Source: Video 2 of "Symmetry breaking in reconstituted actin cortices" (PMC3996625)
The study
The authors build a cell-free system to study the actin cortex. Diluted Xenopus laevis egg cytoplasmic extract, supplemented with labelled actin, is enclosed in water-in-oil emulsion droplets. It also contains ActA, a bacterial protein that activates Arp2/3 and so promotes actin filament nucleation, made amphiphilic so that it can sit at the water-oil interface. They vary temperature, myosin and crosslinkers.

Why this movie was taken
It follows one droplet incubated at 20°C, from soon after it formed; no myosin depletion or added crosslinker is mentioned for it. There is no living cell. Magenta is rhodamine-labelled actin, both monomers and filaments; ActA is not shown. Single panel, spinning disk confocal, a single z-plane. The field of view is 55 µm wide. The printed clock gives time since droplet formation, 03:00 to 31:00 (read as min:s), in 27 frames, about one per minute on average.

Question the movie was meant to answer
How is actin distributed along the edge and in the interior of the droplet, and does this distribution change over time at 20°C?

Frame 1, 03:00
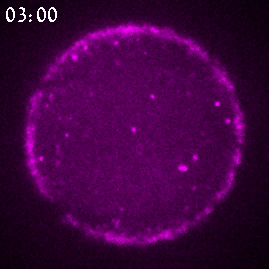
The droplet is a stripped-down model of the animal cell cortex: extract from *Xenopus* eggs, sealed in oil, supplies actin, Arp2/3, myosin and the proteins that cap, crosslink and disassemble filaments. Amphiphilic ActA at the water-oil interface should activate Arp2/3 there, so that new filaments branch off existing ones just beneath the boundary. In living cortices, filaments turn over within tens of seconds to minutes, returning monomers to the cytoplasm, while myosin pulls on the crosslinked network. With no signalling to pattern it, the experiment asks whether such a layer stays evenly spread at 20°C or reorganises.

By three minutes the droplet, about 44 µm across, has already built a cortex: rhodamine-actin is concentrated in a rim roughly 2 µm thick around most of the interface, which fits nucleation by ActA at that surface. The layer is uneven, with denser patches and a few thin stretches or gaps, either because assembly is incomplete or because contraction has begun to open it; one frame cannot say which. The interior keeps a diffuse signal, probably mostly monomers and short filaments, plus scattered bright puncta. These may be actin clusters nucleated in the bulk, perhaps by ActA that is not at the interface, or simply aggregates.

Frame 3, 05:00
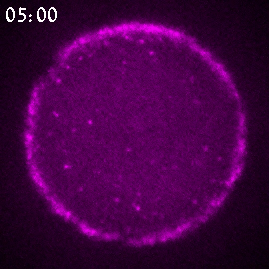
The cortex is remodelling while still surrounding nearly the whole droplet, yet it is not quite even: one arc, about a sixth of the rim, is roughly a third or more brighter than the rest at three, four and five minutes. Local excess assembly or early gathering of the network could each produce that mild bias.

The broad gap present at three minutes is mostly filled by actin within a minute, and its site is covered at five minutes. By then a small break lies farther along the rim. One shoulder, bare at three minutes, fills at four and is thin again at five. If myosin were pulling the layer open from that first gap, it should have widened, so this favours ongoing local assembly, probably through ActA and Arp2/3, balanced by disassembly. The actin shell could also have rotated or slid, carrying gaps out of the plane; single-plane images a minute apart cannot exclude that.

The interior keeps its diffuse actin pool, so material for further assembly evidently remains. Its puncta are now mostly dimmer; the largest had faded by four minutes, by disassembling or by drifting out of the plane.

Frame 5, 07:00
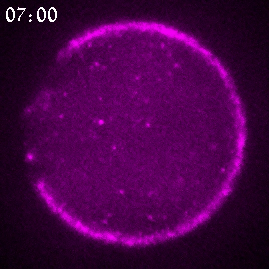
The cortex is breaking symmetry: its thin shoulder has opened into a gap, while the rest of the actin layer has become more continuous. At six minutes the shoulder is open and a short island of cortex remains beyond it. A minute later the island has gone, leaving about 70° of the interface (roughly 27 µm) with only faint haze and one bright punctum. The gap grew mostly on one side, where a stretch of about 12 µm, already thin and dotted at six minutes, cleared within the minute; the margin of the dense cortex beyond it barely moved.

Probably myosin tension in the crosslinked network opened it at its weakest stretch. Simple recoil of an intact layer should also have shifted the dense margin, so the thin actin was probably dismantled in place, pulled apart, or swept into the neighbouring cortex, which brightened a little. The small break seen at five minutes closed by six, and other thin stretches have since filled in, as expected if actin is gathering there, though local assembly could contribute. Contraction thus looks more important than my last note suggested. Rotation of a hole into this plane remains possible. The bare interface still faces a diffuse actin pool, so actin shortage is unlikely to explain the gap.

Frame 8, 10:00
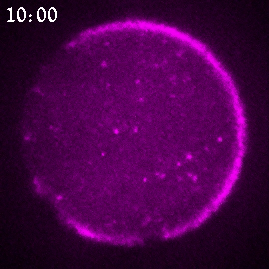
The cortex is polarising: actin is leaving one side of the interface while the opposite side holds a smoother, denser layer. The first gap persists instead of refilling. At ten minutes it spans roughly 100°, apart from a few faint remnants, mainly because the cortex at its lower margin frayed and thinned away in the last minute. Its upper edge withdrew more modestly.

A second break, about 2 µm wide at nine minutes and 4 µm at ten, appeared in cortex that was continuous at eight. It has isolated a short arc, now dimming beside the break, from the main cap. A second rupture, together with the denser far side, fits a network under myosin tension that probably gathers toward the cap while turnover dismantles detached pieces. Rigid rotation of a hole now looks less likely.

Nucleation does not visibly rebuild the bare side in these minutes despite the remaining diffuse actin. Loss of ActA is not the likely reason: in the paper's companion movie of another droplet at 20°C, labelled ActA stays around the whole interface, including the part without a cortex. More probably new filaments are carried off or disassembled faster than they accumulate, or branching is weak where few filaments remain to branch from; ActA is not imaged here.

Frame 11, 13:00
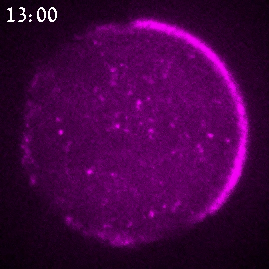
The cortex is gathering into a polar cap as actin clears from the rest of the interface. At ten minutes the main layer spanned about 200°; at thirteen its dense part spans roughly 135° and is brighter. Both margins retreat toward each other, so rotation within the imaged plane cannot account for it, and a cap merely tilting out of the plane would not be expected to brighten. The upper flank first dimmed gradually, then by thirteen minutes shows a sharp step between dense cap and thin tail.

The detached arc kept fading, while its brightest part shifted 7-8 µm along the interface toward the cap over three minutes. If this is the same patch, actin is being carried that way, probably by myosin tension transmitted through sparse connecting filaments, while disassembly outpaces assembly within the arc. Uneven disassembly could also mimic that shift.

Faint, ragged actin clumps now dot the side bared first. Weak nucleation or captured clusters may account for them, but no continuous cortex re-forms. The interior keeps its diffuse pool and puncta.

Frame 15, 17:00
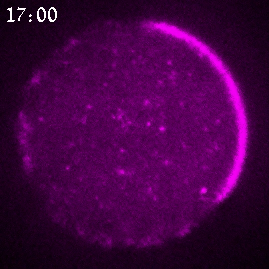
The polarised cortex is settling into a compact cap, and its contraction is slowing. The dense arc shrinks from about 135° to 120° over four minutes, both margins retreating by 3-4 µm, about half the earlier pace. The cap need not be a jammed remnant: in the paper's companion movie of another capped droplet at 20°C, a bleached stretch of cap regains roughly half its signal in one to one and a half minutes. The slowing therefore probably reflects an approach to balance between inward pull, assembly and disassembly, with resistance of the packed network a further possibility. The cap's actin signal nears the top of the display range, so further densification could go unseen. The thin tail beyond the upper margin fades out, and the detached arc breaks into dim patches, probably as disassembly removes filaments cut off from the cap.

Transport continues inside the droplet. A bright actin cluster near the lower margin appears to move about 6 µm in four minutes, brightening on the way, and ends beside the cap's lower end, near a faint strand. Several other puncta also seem to drift capward, most much more slowly, so a sparse bulk network may be pulled in or fluid flow may carry them; their identities between frames are uncertain.

Clumps opposite the cap persist and rearrange without joining into a cortex, so whatever assembly occurs there still does not rebuild the layer.

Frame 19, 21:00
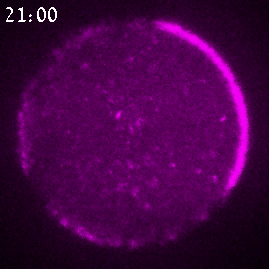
The cap is still shortening slowly while a thin, patchy actin layer reappears over the interface it vacated. The dense arc shrinks from about 120° to 110°. Its lower margin retreats about 3 µm in four minutes and its upper margin only about 1.5 µm, so contraction continues but is close to balanced.

Opposite the cap, scattered clumps join by nineteen minutes into longer faint stretches, and by twenty-one the arc at the droplet's lower side is brighter. Assembly thus probably begins to restore the layer in part. In a companion droplet at 20°C labelled ActA remains on interface that has lost its cortex, so the nucleator is probably still available here, although captured bulk actin could contribute. The layer stays far weaker than the cap, so polarity holds.

The bright cluster beside the cap's lower end moves about 3 µm, nearly keeping pace with the retreating margin, before dimming; it is probably tethered to it. Another punctum approaches the cap's middle and then stays 2-3 µm short of it from nineteen minutes, suggesting that inward transport does not simply deliver every cluster into the cap.

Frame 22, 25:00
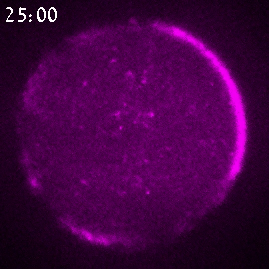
The cap keeps shortening at about the same slow pace and its upper part begins to thin, while the thin cortex outside it is reshuffled rather than steadily rebuilt. The dense arc falls from about 110° to 95-100° in four minutes. Its lower margin retreats roughly 2.5 µm, mostly after twenty-two minutes. Its upper end gives up only 1.5-2.5 µm and tapers, but from twenty-four minutes the outer 10 µm or so on that side is unevenly dimmer than the rest of the cap. That flank is probably losing filaments faster than nucleation replaces them or feeding them into the cap.

A faint, broad actin haze now covers the interface the lower margin left, either new assembly or loosely connected remnants. Opposite the cap, the stretch that had joined up splits: between twenty-one and twenty-four minutes its upper part appears to shift about 6 µm along one flank, while the arc on the lower side shifts about 3 µm along the other, both toward the cap. That is compatible with residual myosin-driven pull on both flanks, though uneven turnover could do the same.

The punctum I described as stopping short of the cap was gone by twenty-two minutes, so it shows no lasting barrier. Another near the droplet's centre apparently stays put, arguing against uniform capward flow.

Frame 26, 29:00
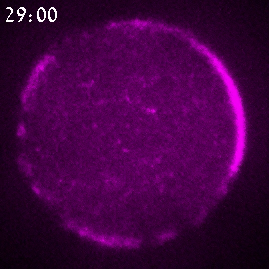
The cap continues to shorten while a thin cortex is rebuilt over much of the interface outside it, so loss and assembly go on side by side and polarity weakens without reversing. The dense arc falls from 95-100° to roughly 70-77°. Nearly all of that comes from its upper end, which gives up about 8-9 µm, while the lower margin retreats only about 1 µm. The upper part, already thinning at twenty-five minutes, dims over its whole length in successive minutes instead of moving inward as a sharp edge, suggesting net filament loss in place as well as pulling into the cap. The remaining cap shows no clear gain in brightness or thickness, although a gain could be hidden near the top of the display range.

Beyond that end, a thin actin layer about 16 µm long becomes clear by twenty-eight minutes, partly over ground the dense cap has just given up, and haze opposite the cap sharpens into an arc by twenty-seven. Their appearance in separate places favours local assembly, probably by ActA still at the interface, though thinned cap remnants and captured bulk actin could contribute.

The lower-side arc's brightest part shifts another 3-4 µm toward the cap, and the arc opposite the cap moves about 3 µm the other way, also toward the cap, after twenty-seven minutes. A second cluster near the droplet's centre barely moves, consistent with cortical pull rather than uniform bulk flow.

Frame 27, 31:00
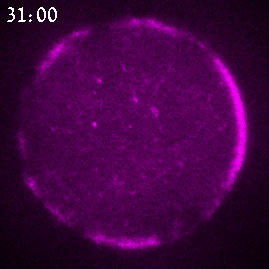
The thin cortex now appears to stream toward the cap along both flanks. Opposite the cap, the upper arc shifts about 6-7 µm one way around the interface, while patches below it and the lower-side arc shift roughly 2-4 µm the other way, widening the gap between them. The layer next to the cap's upper end also shifts about 3 µm capward. If these are the same patches, movement in opposing directions cannot be rotation within this plane and fits cortical flow driven by myosin tension. The main arcs stay bright in transit, so assembly probably keeps pace with loss.

The dense cap shortens to about 70°, but unevenly. Its upper end withdraws about 3-4 µm to a sharp edge, and the stretch between it and the neighbouring thin layer wears down to a faint bridge 8-10 µm long. That layer is thus parting from the cap rather than closing up to it, perhaps through another tension-driven break or local disassembly. The cap's lower end extends only 1-2 µm, probably as a neighbouring thin stretch joins it; some sliding of the whole cap could contribute. The central cluster again barely moves.

At 20°C, then, an almost complete actin rim became a cap that persists while shrinking, with weaker cortex still forming and moving elsewhere and a diffuse interior pool remaining.

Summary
The droplet reduces a cell cortex to egg extract and a nucleating boundary. ActA should activate Arp2/3 at the interface, disassembly should return filaments to the interior pool, and myosin probably tensions the network; none of these proteins is imaged. At 03:00 actin already formed a nearly complete, patchy rim, somewhat denser along one arc, and its first broad gap filled within about a minute. By 06:00-07:00 the layer opened at a thin shoulder and this gap persisted. A second break followed at 09:00-10:00, cutting off an arc that faded. The remaining cortex gathered into a bright cap of about 135° at 13:00 and 120° at 17:00, then shortened more slowly to 95-100° at 25:00. From 24:00 one flank of the cap thinned largely in place, leaving about 70° at 31:00. From 19:00-21:00 thin cortex reappeared outside the cap, and from about 22:00 patches appeared to move toward it along both flanks. Rupture under myosin tension, with continuing assembly and turnover, best fits this sequence, but the movie does not test it.

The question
The movie answers this clearly for this droplet, in this plane. Actin begins as a thin layer around nearly the whole edge (03:00-05:00), opens on one side (07:00), and becomes concentrated in one cap (13:00-17:00) that lasts to 31:00. The asymmetry is strongest at about 14:00-18:00. It weakens later, as the cap shortens and the nearly bare edge outside it partly regains weaker arcs (25:00, 31:00). The interior keeps diffuse actin throughout; its bright puncta become fewer after about 20:00, with no lasting large aggregate in this plane. The distribution therefore changes from nearly symmetric to polarised. The paper's companion movies fit this: another droplet at 20°C also carries a cap, and one at 30°C has a rim around nearly the whole edge. Single droplets cannot show that temperature or myosin is the cause, and one plane cannot give the cap's full shape.

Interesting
1. An early gap healed, whereas one a few minutes later persisted. Tension or connectivity may have crossed a threshold as the network matured. The difference is clear, its cause a guess, and gap rotation could contribute. Laser-cutting the cortex at different ages, with volumetric imaging, would test this.

2. Cortex re-formed after 19:00 on interface already cleared, yet stayed weak. Loss of ActA is an unlikely reason, because in the companion movie of another 20°C droplet labelled ActA stays around the whole interface, including the part without cortex. New filaments may be carried away or disassembled before they accumulate, or branching may be weak where few filaments remain. Reappearance is fairly certain, its limit is not. Labelled ActA and Arp2/3 in this kind of droplet, with myosin or Arp2/3 inhibited after the cap forms, would separate these.

3. Separate arcs shifted in opposite directions, apparently toward the cap, most clearly between 29:00 and 31:00 at roughly 1-3.5 µm/min. This suggests cortical flow continuing after polarisation. A companion capped droplet at 20°C replaces roughly half its bleached cap signal in one to one and a half minutes, so the cap is probably a dynamic balance rather than a fixed remnant. Confidence in the flow is moderate because patches could be misidentified or turn over unevenly. Faster speckle imaging, with myosin inhibited late, would test whether filaments really move and what drives them.

